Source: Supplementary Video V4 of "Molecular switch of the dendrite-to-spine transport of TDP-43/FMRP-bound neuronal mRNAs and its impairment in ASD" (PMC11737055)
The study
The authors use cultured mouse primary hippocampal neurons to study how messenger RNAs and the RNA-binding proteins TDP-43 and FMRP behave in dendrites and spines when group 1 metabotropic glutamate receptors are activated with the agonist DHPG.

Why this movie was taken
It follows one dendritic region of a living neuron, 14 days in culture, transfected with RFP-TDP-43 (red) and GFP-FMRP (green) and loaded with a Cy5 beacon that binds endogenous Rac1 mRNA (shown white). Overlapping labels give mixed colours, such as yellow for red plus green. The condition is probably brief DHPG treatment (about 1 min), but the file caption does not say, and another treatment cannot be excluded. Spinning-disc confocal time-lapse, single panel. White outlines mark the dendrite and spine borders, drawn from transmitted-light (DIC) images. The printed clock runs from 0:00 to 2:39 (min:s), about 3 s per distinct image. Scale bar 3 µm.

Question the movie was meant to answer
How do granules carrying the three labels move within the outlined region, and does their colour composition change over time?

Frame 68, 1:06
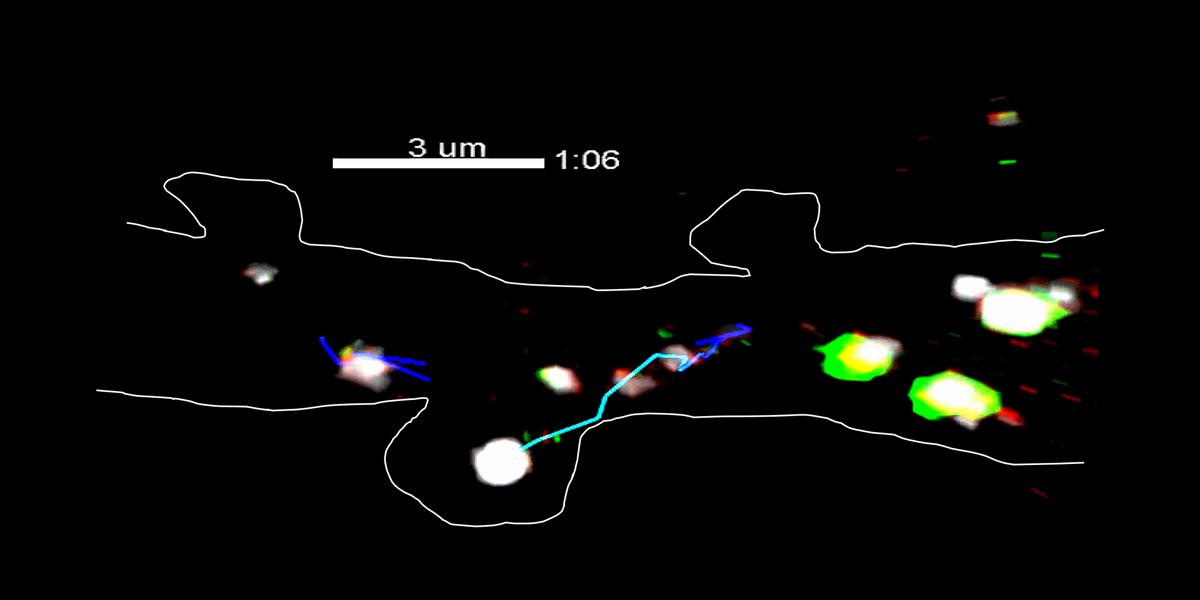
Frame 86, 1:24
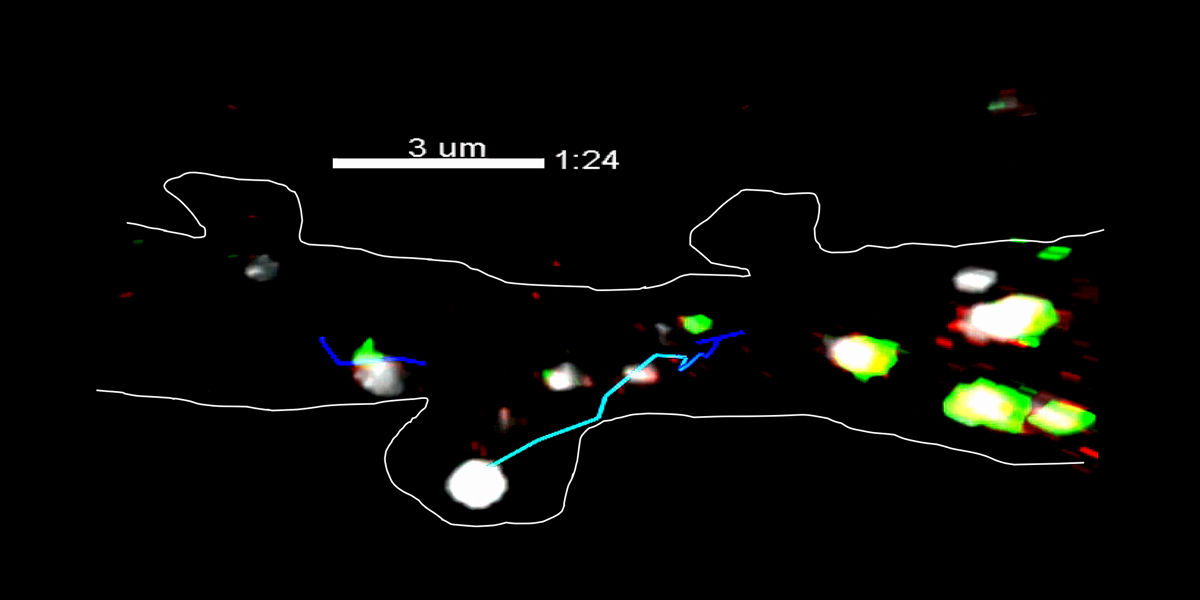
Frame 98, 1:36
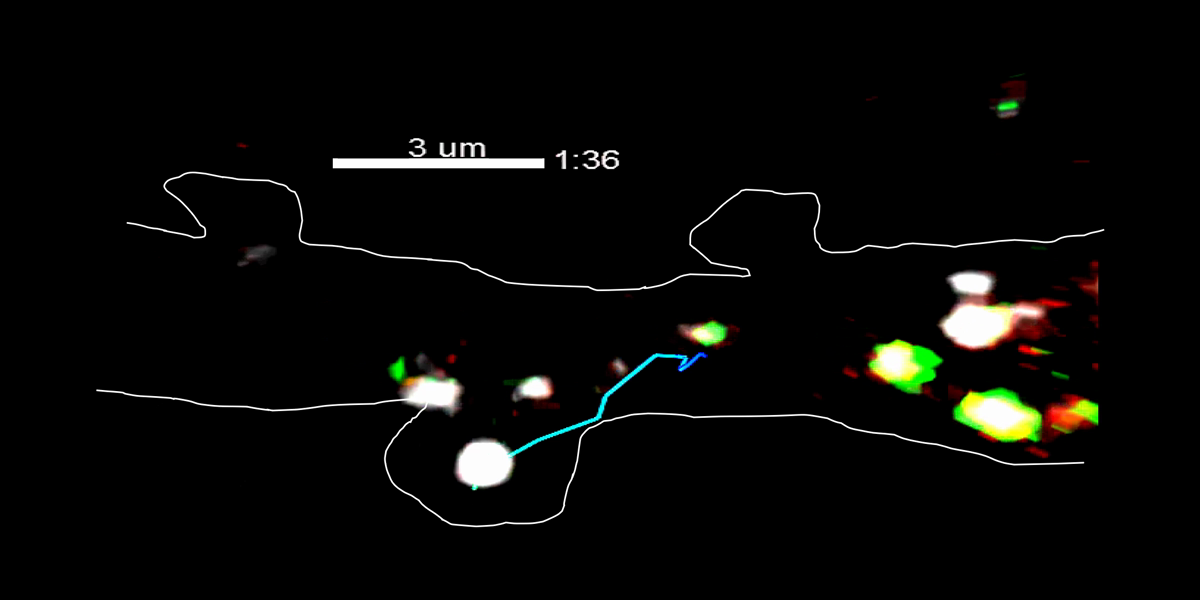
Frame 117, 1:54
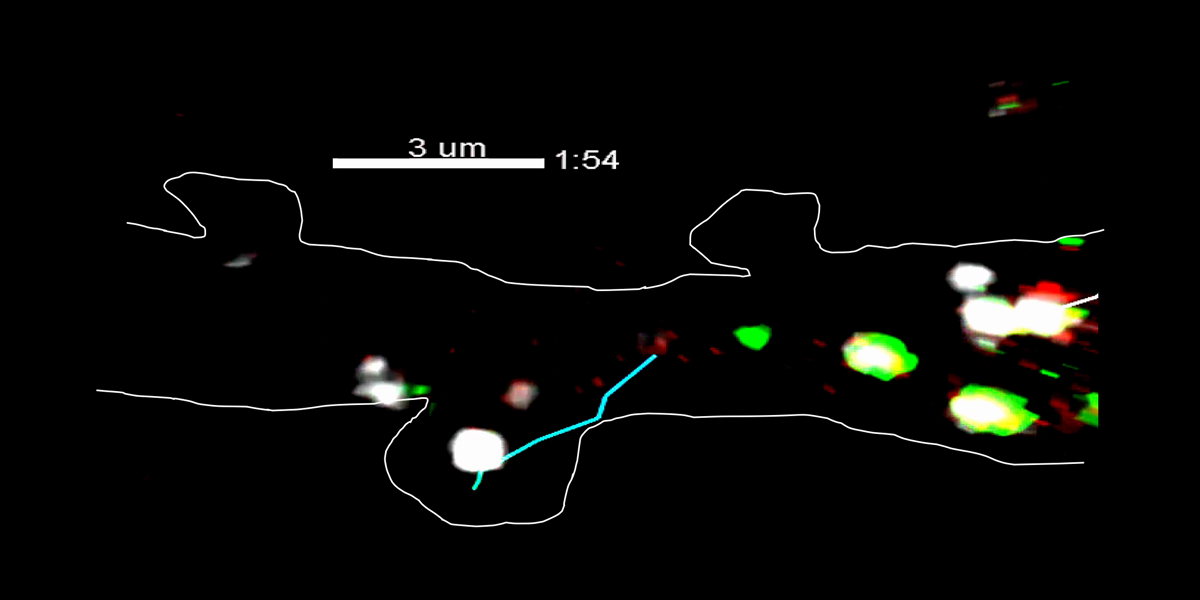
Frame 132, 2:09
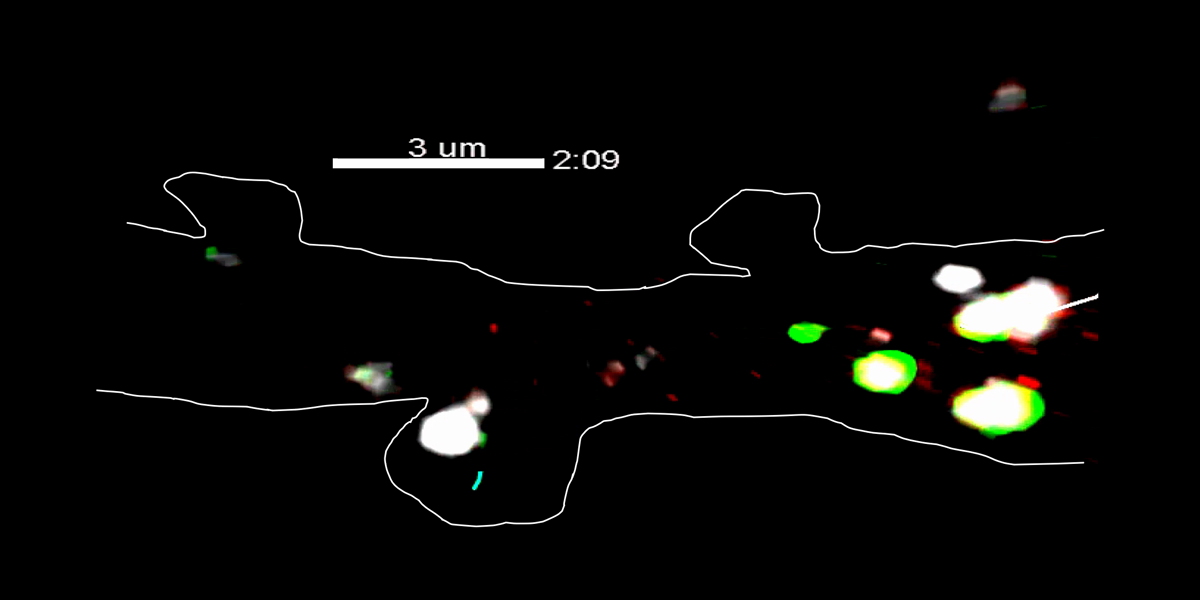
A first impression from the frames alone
One FMRP packet may be left where the Rac1 granule launches, then carried the opposite way and relayed to other granules. Frames: an FMRP patch stays near the start of the large granule's track at 0:57. An FMRP-rich particle is seen at almost the same place from 1:12, parts from a faint Rac1 particle at 1:39-1:48, looks FMRP-only, and moves steadily away from the spine until 2:15. It then reaches the middle granule, an FMRP bulge appears on that granule's far side at 2:21, a free FMRP patch lies beyond it at 2:24, and a patch abuts the upper pair at 2:27 and shrinks by 2:33. The notes treated these as separate events. Inference: the sequence fits one packet travelling over 3 µm while the Rac1 body goes into the spine. That would be physical sorting of FMRP away from its cargo and delivery to another granule, rather than dispersal into cytosol. Fading cannot create it, because FMRP is the signal that persists. Weak links are 1:03-1:09, when FMRP at the launch site is faint, and 2:18-2:21, when the packet overlaps the middle granule.

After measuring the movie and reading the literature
FMRP particle's start and hand-off not shown
One mostly FMRP-labelled speck really does drift about 1.6 µm along the dendrite away from the spine, as the paper itself reports, but the green patch said to be its origin matches green signal that trails every fast-moving granule in this movie, and its later hand-off to other granules is not shown.

Two tests that would decide this cannot be run: the raw single channels with their exposure times, and photoconverted FMRP. What follows rests on one event in one rendered movie.

The claim is that a packet of FMRP is dropped where a large Rac1 mRNA granule leaves for a spine, travels the other way, touches a second granule and is handed to a third. Only the middle part stands, and the authors already describe it.

A small green particle is real. It is detected in 21 of 22 images from 1:12 to 2:15 and drifts 1.6 µm away from the spine, with pauses and reversals. It is FMRP-only intermittently: red exceeds green at 1:12, is near zero at 1:15, returns at 1:21-1:42 and again at 2:00-2:06. The V4 legend says the green granule continues anterograde while the white and red one enters the spine; Fig. S1E circles this particle and Fig. 7 builds it into the model.

Its origin is doubtful. The 0:57 patch sits 15 px from where the large granule had been one image before. A dropped packet should stay, yet the launch site is empty in 3 of the next 4 images, with a small speck at 1:06. Green instead appears at the granule's previous position at 1:03 and, faintly, at 1:06. This is general in the movie: in 16 of 16 steps of at least 20 px, green lies behind the granule, and in 14 of 14 when this event is left out. The trailing is seen; its cause is not. Green may be exposed before Cy5, or FMRP may drag behind. Against the first, Methods say simultaneous excitation; the mock movie shows no trailing, although its granules look largely stationary. Residue was also weak at 1:00 and absent at 1:09. Published panels skip 0:57-1:12. My doubt covers this example only, not Table 3 or the biochemistry.

The relay is weaker. The particle reaches the middle granule's edge at 2:18, but the 2:21 bulge lies 18 px from where that granule had just been, and the granule keeps no extra green: 355-407k before, 254-340k after. A free patch at 2:24 is of similar size, which favours the claim, yet linking it needs about 33 px per image against at most 22 before. Passing by is possible; delivery is not shown.

Neither of two other three-colour movies shows a relay in sampled frames. The papers opened support dynamic granules and activity-dependent disassembly and warn of delays between colours. Interest is low: the real part is published and the new part is unsupported.

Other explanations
A. One FMRP packet detached at launch, then drifted away (the paper's reading, without relay). For: similar place, the 1:06 speck, mostly one free packet on the route. Against: launch site empty in 3 of 4 images at 1:00-1:09; green follows the granule to the spine mouth; particle is yellow at 1:12. About 0.2. White saturation hides any FMRP still on the large granule, so its FMRP loss cannot be measured here.
B. Same packet relayed through the middle granule to the upper pair. For: packet reaches the granule's edge at 2:18; 2:24 patch of similar size; overlapping green sum of 492k at 2:21 fits temporary addition. Against: bulge fits trailing, no lasting gain, about 33 px/step jump. About 0.05. Passing by and reappearing at 2:24 without transfer: about 0.2 for that segment.
C. Physical FMRP tail dragged behind rather than exposure delay. Cannot be separated without acquisition metadata; in either case the 1:03 and 1:06 green followed the granule.
D. Threshold or focus flicker. Particle area varies 284-1057 px and red/green 0.01-1.24. It may cause colour changes; it cannot make the sustained drift.

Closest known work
PMC11737055 (source, opened) is nearest: same particle, same detachment and anterograde movement. Left over beyond it: only the relay, which is not supported, and the trailing-colour caution about this example. PMC7681104 (opened, passages): TDP-43/FMRP colocalisation falls on KCl stimulation in fixed neurons; background says granules exchange components; no live packet. PMC8903291 (opened, passages): FMRP granules dynamic, FRAP 82% recovery, t1/2 21.9 s in Drosophila cells; no packet relay. PMC4658086 (opened, passages): delays between colour channels impede interpretation of fast neuronal transport. PMC3984138 (abstract only): non-simultaneous two-channel imaging complicates association of moving vesicles.

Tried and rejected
Position noise as the cause of trailing: it would give a matching positive relation to the next step; none found. The launch event alone driving the trailing result: removing it leaves -0.61 and 14 of 14 fast steps. Repeated measures inflating it: the track-clustered interval still excludes zero. First mock-movie run had only n=5 and was rerun at a lower threshold. Lasting green gain by the middle granule: not found. Not runnable here: raw channels, z-stacks, exposure order, photoconversion. Repeated frames were collapsed to 54 images.

